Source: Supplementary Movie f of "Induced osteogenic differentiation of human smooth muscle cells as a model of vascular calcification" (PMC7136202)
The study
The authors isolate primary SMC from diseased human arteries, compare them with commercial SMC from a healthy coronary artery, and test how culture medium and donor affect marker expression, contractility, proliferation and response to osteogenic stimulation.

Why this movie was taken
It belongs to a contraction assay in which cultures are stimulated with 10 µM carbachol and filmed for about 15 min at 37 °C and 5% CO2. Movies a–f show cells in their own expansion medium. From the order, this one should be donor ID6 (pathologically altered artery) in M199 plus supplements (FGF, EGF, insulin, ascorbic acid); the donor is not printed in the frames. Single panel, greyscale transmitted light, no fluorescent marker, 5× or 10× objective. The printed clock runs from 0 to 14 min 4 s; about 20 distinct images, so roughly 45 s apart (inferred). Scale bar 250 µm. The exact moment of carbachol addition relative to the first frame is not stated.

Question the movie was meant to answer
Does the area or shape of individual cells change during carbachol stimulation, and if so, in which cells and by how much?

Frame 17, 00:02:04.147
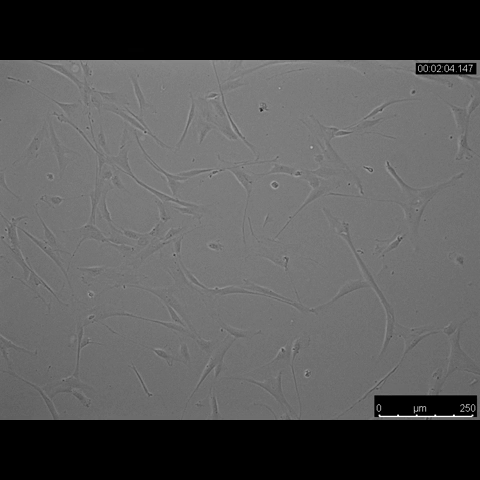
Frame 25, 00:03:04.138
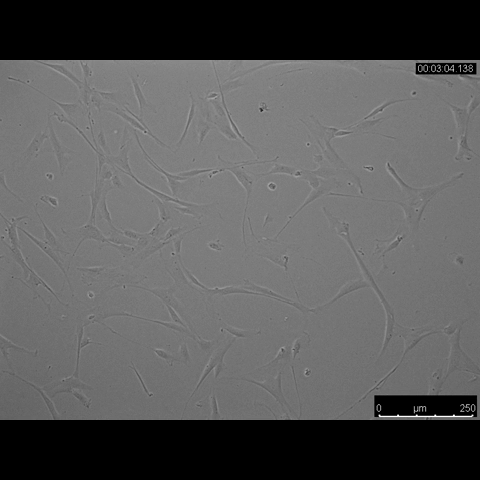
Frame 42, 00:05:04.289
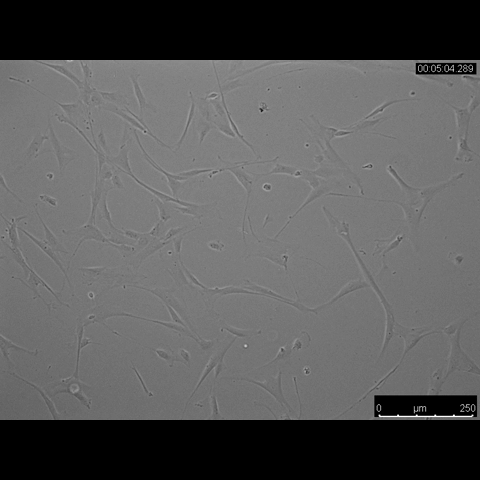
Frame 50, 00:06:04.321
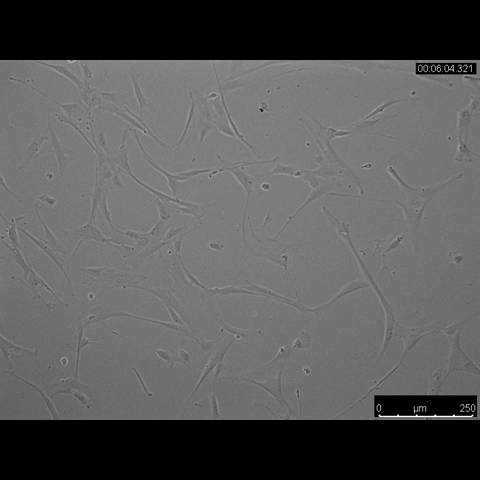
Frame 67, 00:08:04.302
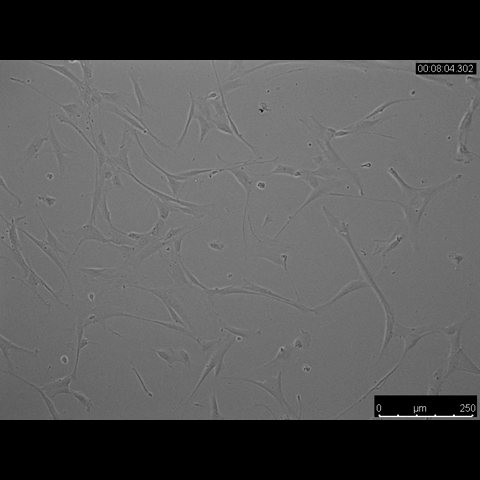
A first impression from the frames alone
One cell draws in abruptly and then re-spreads: a reversible contraction–spreading cycle within about 10 min. Frames: the cell has a flat body with a ruffled side process at 0–2 min and becomes a thick, refractile, tilted oval by 3 min. Its edge roughens over 7–9 min. From 10 min it is a flatter triangle with pointed corners, which widen through 13–14 min. Known: spread cells can retract through myosin pull and re-spread through Rac-driven ruffling. Inference: this is the only clear retraction followed by apparent recovery, so this retraction was not death. The drop and slow recovery resemble a transient contractile response, but the same sequence would be ordinary in a cell exploring its substrate. Loose attachment or rotation could also mimic it.

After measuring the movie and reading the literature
One artery muscle cell shrinks, then partly re-spreads
In a film of human artery muscle cells given a contraction-inducing drug, one small cell pulls one end in within a minute, loses roughly 40-50% of its footprint and spreads out again over about ten minutes in partly new directions; whether the drug caused it cannot be told from the films.

No film here lacks carbachol, so what caused this event cannot be tested. What can be tested is the shape change, in one cell.

A small isolated cell at the far left does broadly what the first reader described. For two minutes it is a low, elongated cell with a ruffled left end and a faint flat margin. Between 2 and 3 min its right end and lower margin come in and the body becomes a thick refractile oval. Hand-traced area falls from about 1,080 to 600 µm2 and returns to about 860 µm2. An automatic measure of the dark interior falls to 50% and returns to 98%, overstating recovery because it fills the final concavities; it also declines somewhat before the main step. Measures that include the bright halo show no trough, so the size of the change depends on excluding it. The positions of the two ends, which do not depend on area, agree with a draw-in and regrowth. Drift is negligible and rotation does not reproduce the change.

The event is one-ended. The right end lets go while the left end holds and then advances; the cell finishes displaced, with a new outline. That resembles a crawling cell releasing one end, as described for fibroblasts, more than a muscle cell shortening and relaxing in place. The mechanism is inferred.

Timing cuts both ways. This cell's step is early, and in movie a 8 of the 9 screened sites shown are cells stepping at 3-6 min. But in this field about six cells change at 3, 5, 7, 9, 10 and 12-13 min, not together. One of the six clearly re-spreads; a second loses its raised contrast but was not traced. Elsewhere, one cell in movie a partly re-extends; none did among the sites shown in c, e and i, and j was not screened. Cell areas fluctuate in medium alone in a comparable assay.

The source paper appears to have outlined this cell in Figure 3a, ID6: an oval before, three-pointed after 15 min. My rough trace of the print gives a ratio of about 0.88, in line with its 'slight contraction'. The movie adds a deeper trough between those snapshots. For this cell, then, the endpoint hid the largest change: a modest caution for endpoint assays, and a familiar kind of event. The decisive test is many cells traced each minute with carbachol, vehicle, and carbachol plus atropine, with a calcium reporter.

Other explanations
1. Transient carbachol contraction with recovery (about 22%). For: early step; clustered early steps in movie a; thickening. Against: scattered 3-13 min steps in this field and cell steps at about 10-12 min in movie i; displacement and new outline. Addition time unknown; vehicle and atropine tests cannot be run.
2. Medium or mechanical disturbance (about 5%). For: round bodies settle through the film; mean brightness 105.5 -> 116.9 at 1-2 min, just before the step. Against: the cell's own left end holds; no comparable jump in a or e.
3. Rigid rotation or loose attachment (about 2%). For: axis tilts from about 76 to 61-64 degrees. Against: left end fixed, match only 0.47, contrast doubles.
4. Focus, drift or segmentation artefact (about 1% for the shape change itself). For: halo-inclusive measures show no trough. Against: both end positions, hand traces and dark-interior hulls agree; drift at most 0.25 px.

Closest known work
Nearest: PMC6449838 (opened, passages): tracks area of single human vascular smooth muscle cells with endothelin-1 and a medium-only control, in which areas also fluctuate about zero. Same measure; differs in agonist, label and before/after populations. Left as new: only a minute-by-minute trough and re-spread in one carbachol-treated cell.
PMC7136202 (source, opened): same cell, two end points only.
PMC10881163 (opened, passages): fibroblasts make transient protrusions and irregular, abrupt tail retractions; same kind of event, other cell type, no agonist.
PMC7380942 (opened, passages): rear detaches and contracts, then the polarity pattern resumes; mechanism class only.
PMC4766498 (opened, passages): fibroblast edges cycle protrusion and retraction with about 80 s persistence; drug pulses give large reversible changes.
PMC3566215, PMC5648286 (opened, passages): carbachol raises calcium in muscle-like cells; possible trigger, not this shape cycle.
PMC8830533 (abstract in search only): isolated vascular smooth muscle cells on hydrogels.

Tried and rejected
Threshold areas and convex hull including halo: wandering or flat, because the flat margin is faint at 0-2 min and the halo brightens at 3 min. Rigid rotation: rejected. Field-wide contrast screen: most hits in f, c and e are settling or drifting bodies, so its counts are not retraction rates, and cells were picked out by eye. Static-object control: only partly usable. Hull of the movie a parallel: contaminated by its neighbour. Not done: blind retracing, tracing of the other cells, screening movie j, vehicle or atropine comparison (no such film).

